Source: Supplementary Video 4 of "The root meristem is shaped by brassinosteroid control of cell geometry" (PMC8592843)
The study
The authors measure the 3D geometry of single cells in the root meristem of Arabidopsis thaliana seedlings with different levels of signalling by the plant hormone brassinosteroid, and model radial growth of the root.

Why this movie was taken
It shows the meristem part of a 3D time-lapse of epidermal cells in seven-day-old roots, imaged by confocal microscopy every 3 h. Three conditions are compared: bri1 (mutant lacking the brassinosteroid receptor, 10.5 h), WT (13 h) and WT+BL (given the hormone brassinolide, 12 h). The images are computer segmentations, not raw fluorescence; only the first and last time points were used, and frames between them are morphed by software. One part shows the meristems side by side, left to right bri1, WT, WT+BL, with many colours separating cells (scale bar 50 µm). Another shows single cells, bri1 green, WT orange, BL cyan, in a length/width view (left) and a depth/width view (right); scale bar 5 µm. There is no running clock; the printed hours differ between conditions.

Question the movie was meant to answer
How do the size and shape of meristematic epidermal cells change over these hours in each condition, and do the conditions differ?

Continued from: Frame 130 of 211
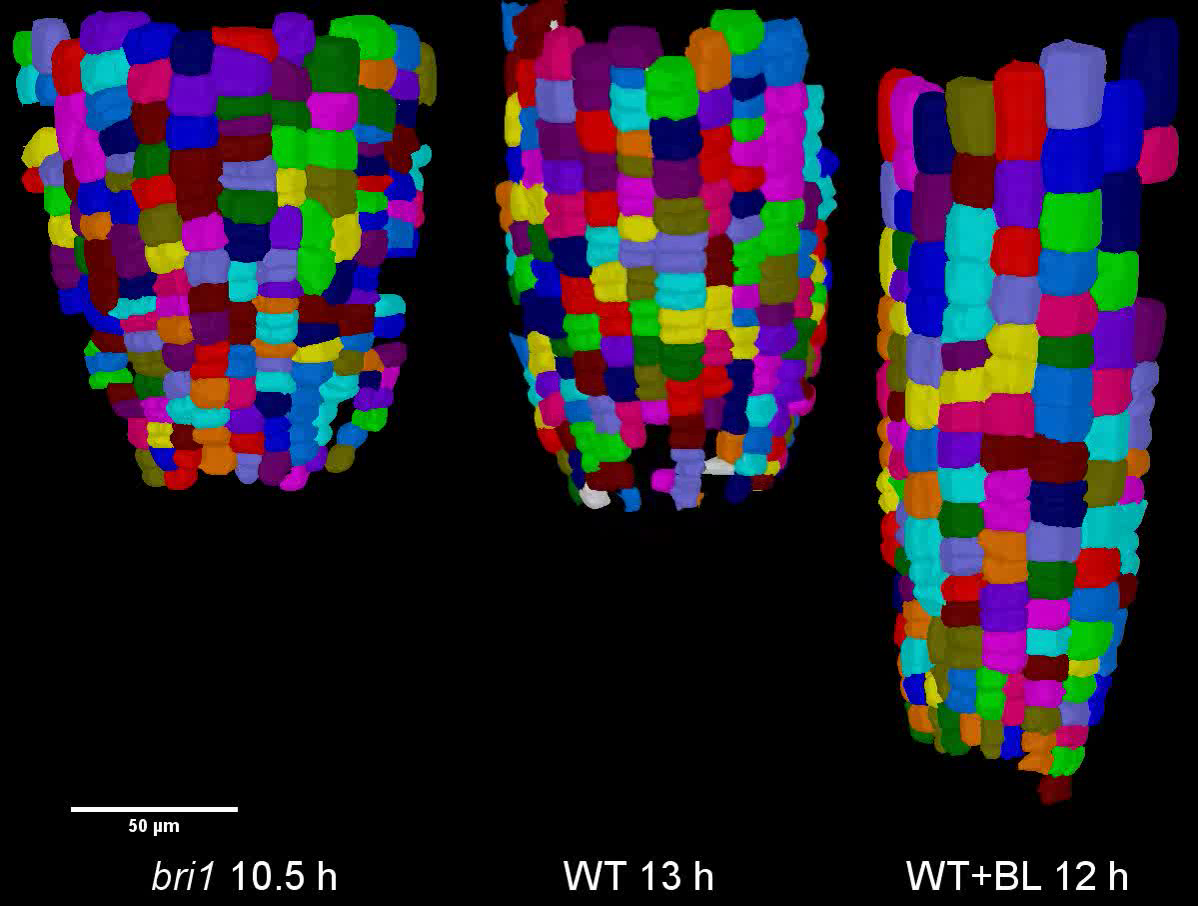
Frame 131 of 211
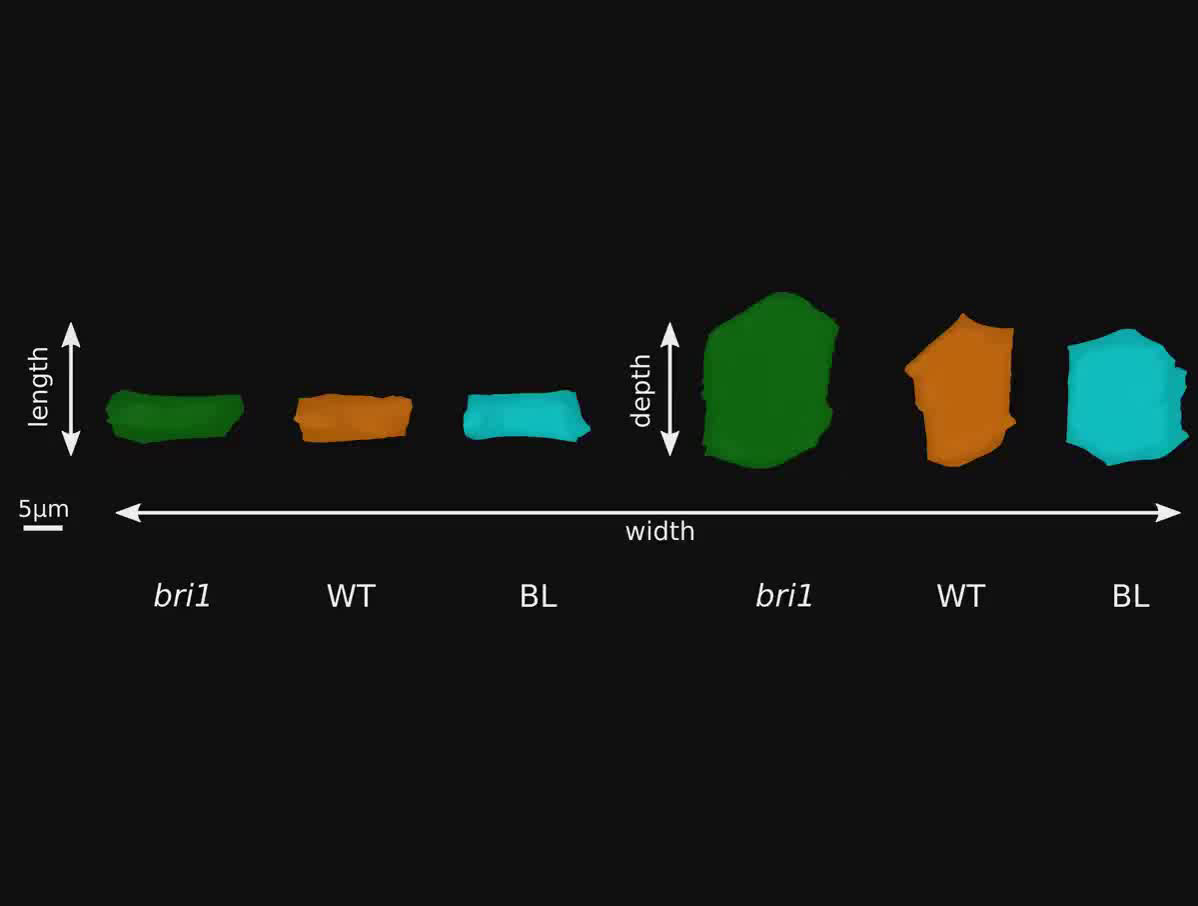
The single-cell views now reveal the hidden dimension: young epidermal cells are flat plates, short along the root but wide and deep across it. All three example cells are about 6 µm long, so before any visible change in this sequence they differ mainly radially. The bri1 cell is about 18 µm wide and 23 µm deep, against roughly 15 by 20 µm in WT and 16 by 18 µm with brassinolide. Its cross-section is roughly half again as large as WT's and 40% larger than the treated cell's.

This supports my suggestion that losing BRI1 alters radial form, and it fits bri1's broader sleeve. BRI1 signalling probably restrains radial expansion, through wall mechanics or division patterns; in other work, roots lacking all three brassinosteroid receptors also make extra cell files (PMC5394764). The angular outlines probably reflect contacts with neighbouring epidermal and underlying cortical cells, so position or hair-cell identity could also affect shape. One cell per condition cannot settle this, and growth cannot yet be judged in these cells.

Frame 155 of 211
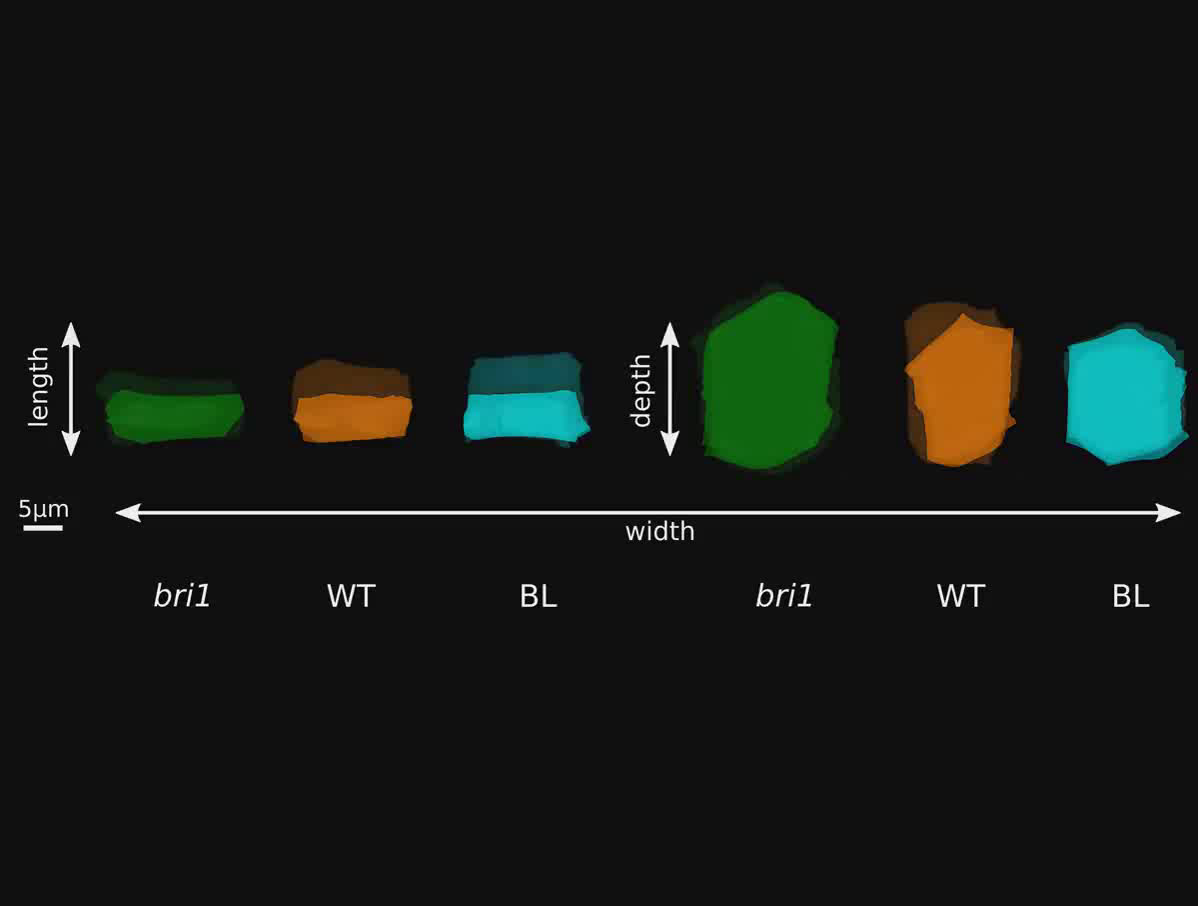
Each cell is now compared with what appears to be its later outline, and most growth has gone into length. The faint outline comes up already at full size behind an unchanged cell, so it gives the net result, not the pace. From about 6–7 µm at its longest, the brassinolide-treated cell reaches roughly 12 µm, WT about 11 µm and bri1 only about 9–10 µm. Even allowing for bri1's shorter interval, it lags WT. That is the same order as in the tissues, where treated epidermis lengthened most and bri1 least, so BRI1 probably supports part of normal elongation; meristem position could also contribute.

Across the root, bri1 gains about 1 µm in width and 2 µm in depth, and WT about 1 µm in depth, while the treated cell barely changes. WT's tapered side also fills out, though segmentation or alignment may contribute. Extra hormone therefore probably biases wall yielding lengthwise. The bri1 cell's large cross-section was mostly present at the start, so it was probably built earlier. No cross-wall is visible, so division cannot be judged.

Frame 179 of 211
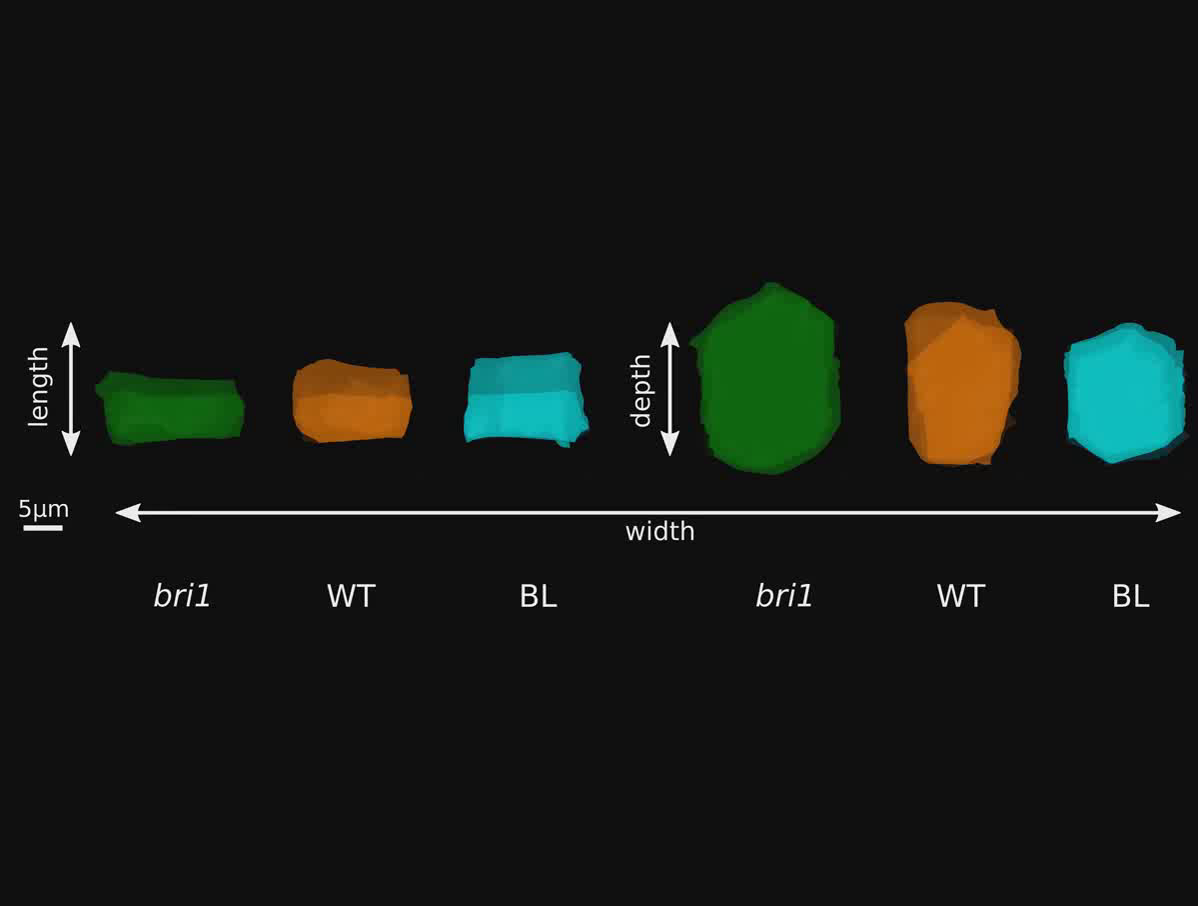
No new growth occurs over this interval: each cell's later shape is simply fading in over the earlier one, giving a clearer reading of the same net change. The bri1 cell remains a shallow plate, now roughly 8–9 µm long but about 19 µm wide and 25 µm deep. The brassinolide-treated cell has become much more block-like, nearly 12 µm long on a cross-section still about 16 by 18 µm, and WT lies between.

The clearer outlines separate radial from lengthwise growth. The bri1 cell's cross-section enlarges by about 15%. WT's gains about 30%, mostly by filling its tapered side, while the treated cell's gains only 2–3%. Extra hormone therefore seems to direct added volume almost wholly into length, whereas both bri1 and WT spend about a third of their growth radially. Within bri1, weaker lengthwise wall yielding could explain why the cell stays flat, since it lengthens least from the largest base. WT's irregular starting shape makes its radial gain the least certain, and single cells and small segmentation shifts cannot prove the bias.

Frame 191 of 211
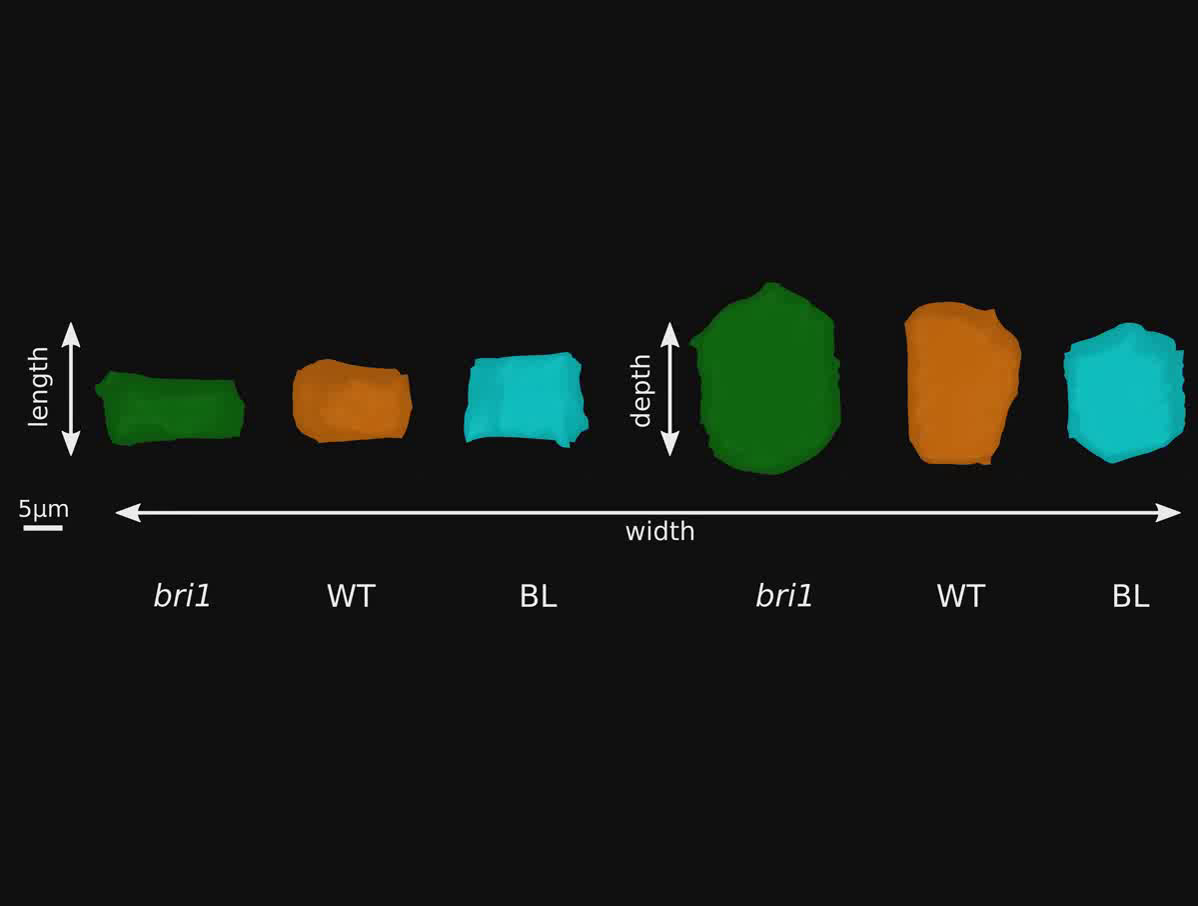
The cells do not grow further here: the earlier shapes have disappeared, leaving each cell's later form. In these examples, brassinosteroid level changes where volume goes more than final cell size. The bri1 cell averages about 8 µm long, and is 19 wide and 25 deep; WT averages 9–10 by 15–16 by 21, and the treated cell 10 by 16 by 18–19. Allowing for rounded corners, all come out near 2,500–3,000 µm³, so turgor-driven water uptake has filled similar volumes in differently proportioned walls. WT and treated cells roughly doubled in volume, while bri1 gained about 60%, over a shorter interval and from a larger start.

The cells lengthened about 1.4-fold in bri1, 1.7-fold in WT and 1.8-fold with hormone. Their tissues lengthened about 1.3-, 1.5- and 2-fold, so the examples follow the same order and are fair representatives. Division of length and girth thus shifts with signalling: bri1 stays flat, WT is intermediate, and the treated cell is the most block-like.

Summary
The meristem epidermis grows as turgor stretches walls whose mechanics set how far each cell extends along the root, around it or in depth. From other work, brassinosteroid acting through BRI1 activates proton pumps that acidify the wall (PMC9525061), and alters division and gene expression.

The three roots share ten frames per hour, and hours between the end states are interpolated. All three tissues began as files of short cells. Brassinolide-treated epidermis doubled in length by 12 h (frame 121), its tipward end moving nearly 10 µm/h. WT lengthened at nearly 4 µm/h, to about 1.5 times its starting length by 13 h, and bri1 at just over 3 µm/h, to about 1.3 times by 10.5 h. Over the same 10.5 h WT gained about 39% and bri1 33%. In every root about two-thirds of the gain came from the shootward half; there, unseamed treated cells became longer than wide. Girth rose only a few percent. The halts mark the last imaged states, not growth arrest. Blocks that gained seams suggest division continued in all three.

The single-cell views (frames 131–191) compare start and end only. Cells began as plates about 6 µm long, and bri1's cross-section was the largest throughout.

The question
Cells grew mainly in length in every condition, and the conditions differ. The example bri1 cell went from about 6 to 8 µm in mean length, WT from 6 to 9–10 and treated from 6 to 10. The cross-section enlarged by about 15% in bri1 and 30% in WT, where a tapered side filled out, but by only 2–3% with hormone. bri1 therefore stays flat and radially large, while brassinolide makes cells block-like. Final volumes were similar, about 2,500–3,000 µm³.

The movie answers this partly. Frames 1–130 show strong hormone-driven lengthening clearly, and a modest lag in bri1; frames 131 and 191 show 3D shape, but in one cell per condition. Cells and tissues agree on the order bri1, WT, treated. Only one root per condition is shown, WT's tipmost cells were not matched, and rates over time cannot be read from morphing.

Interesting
1. Added hormone more than doubles lengthening, yet losing BRI1 costs little: bri1 matches WT in the shootward half of the meristem and lags in the tipward half (about 20% against 30% in 10.5 h). Residual elongation may use the related receptors BRL1 and BRL3 or other inputs; triple receptor mutants elongate less along the whole meristem (PMC5394764). A companion movie that adds the elongation zone shows bri1 falling further behind, about 2.1-fold against 2.5-fold in 10.5 h. I am moderately sure of the pattern, with one root each. Test with several brassinolide doses and position-matched cells in bri1 and triple mutants.

2. Hormone raises extension in both halves of the meristem, roughly 2.6-fold over WT shootward and 2-fold tipward, so it amplifies an existing gradient. New seams in treated blocks lie mostly tipward. Hormone may advance the exit from division, or simply loosen walls everywhere. I am fairly sure of the gradient, less of the cause. Test with a mitotic cyclin reporter and cell-by-cell tracking every 3 h.

3. The treated face shows about eight files, against ten to twelve in WT and bri1, already at the start. This could reflect hormone exposure before imaging, root-to-root variation or incomplete segmentation. I have low confidence. Test by counting epidermal files in cross-sections of many roots before and after treatment.

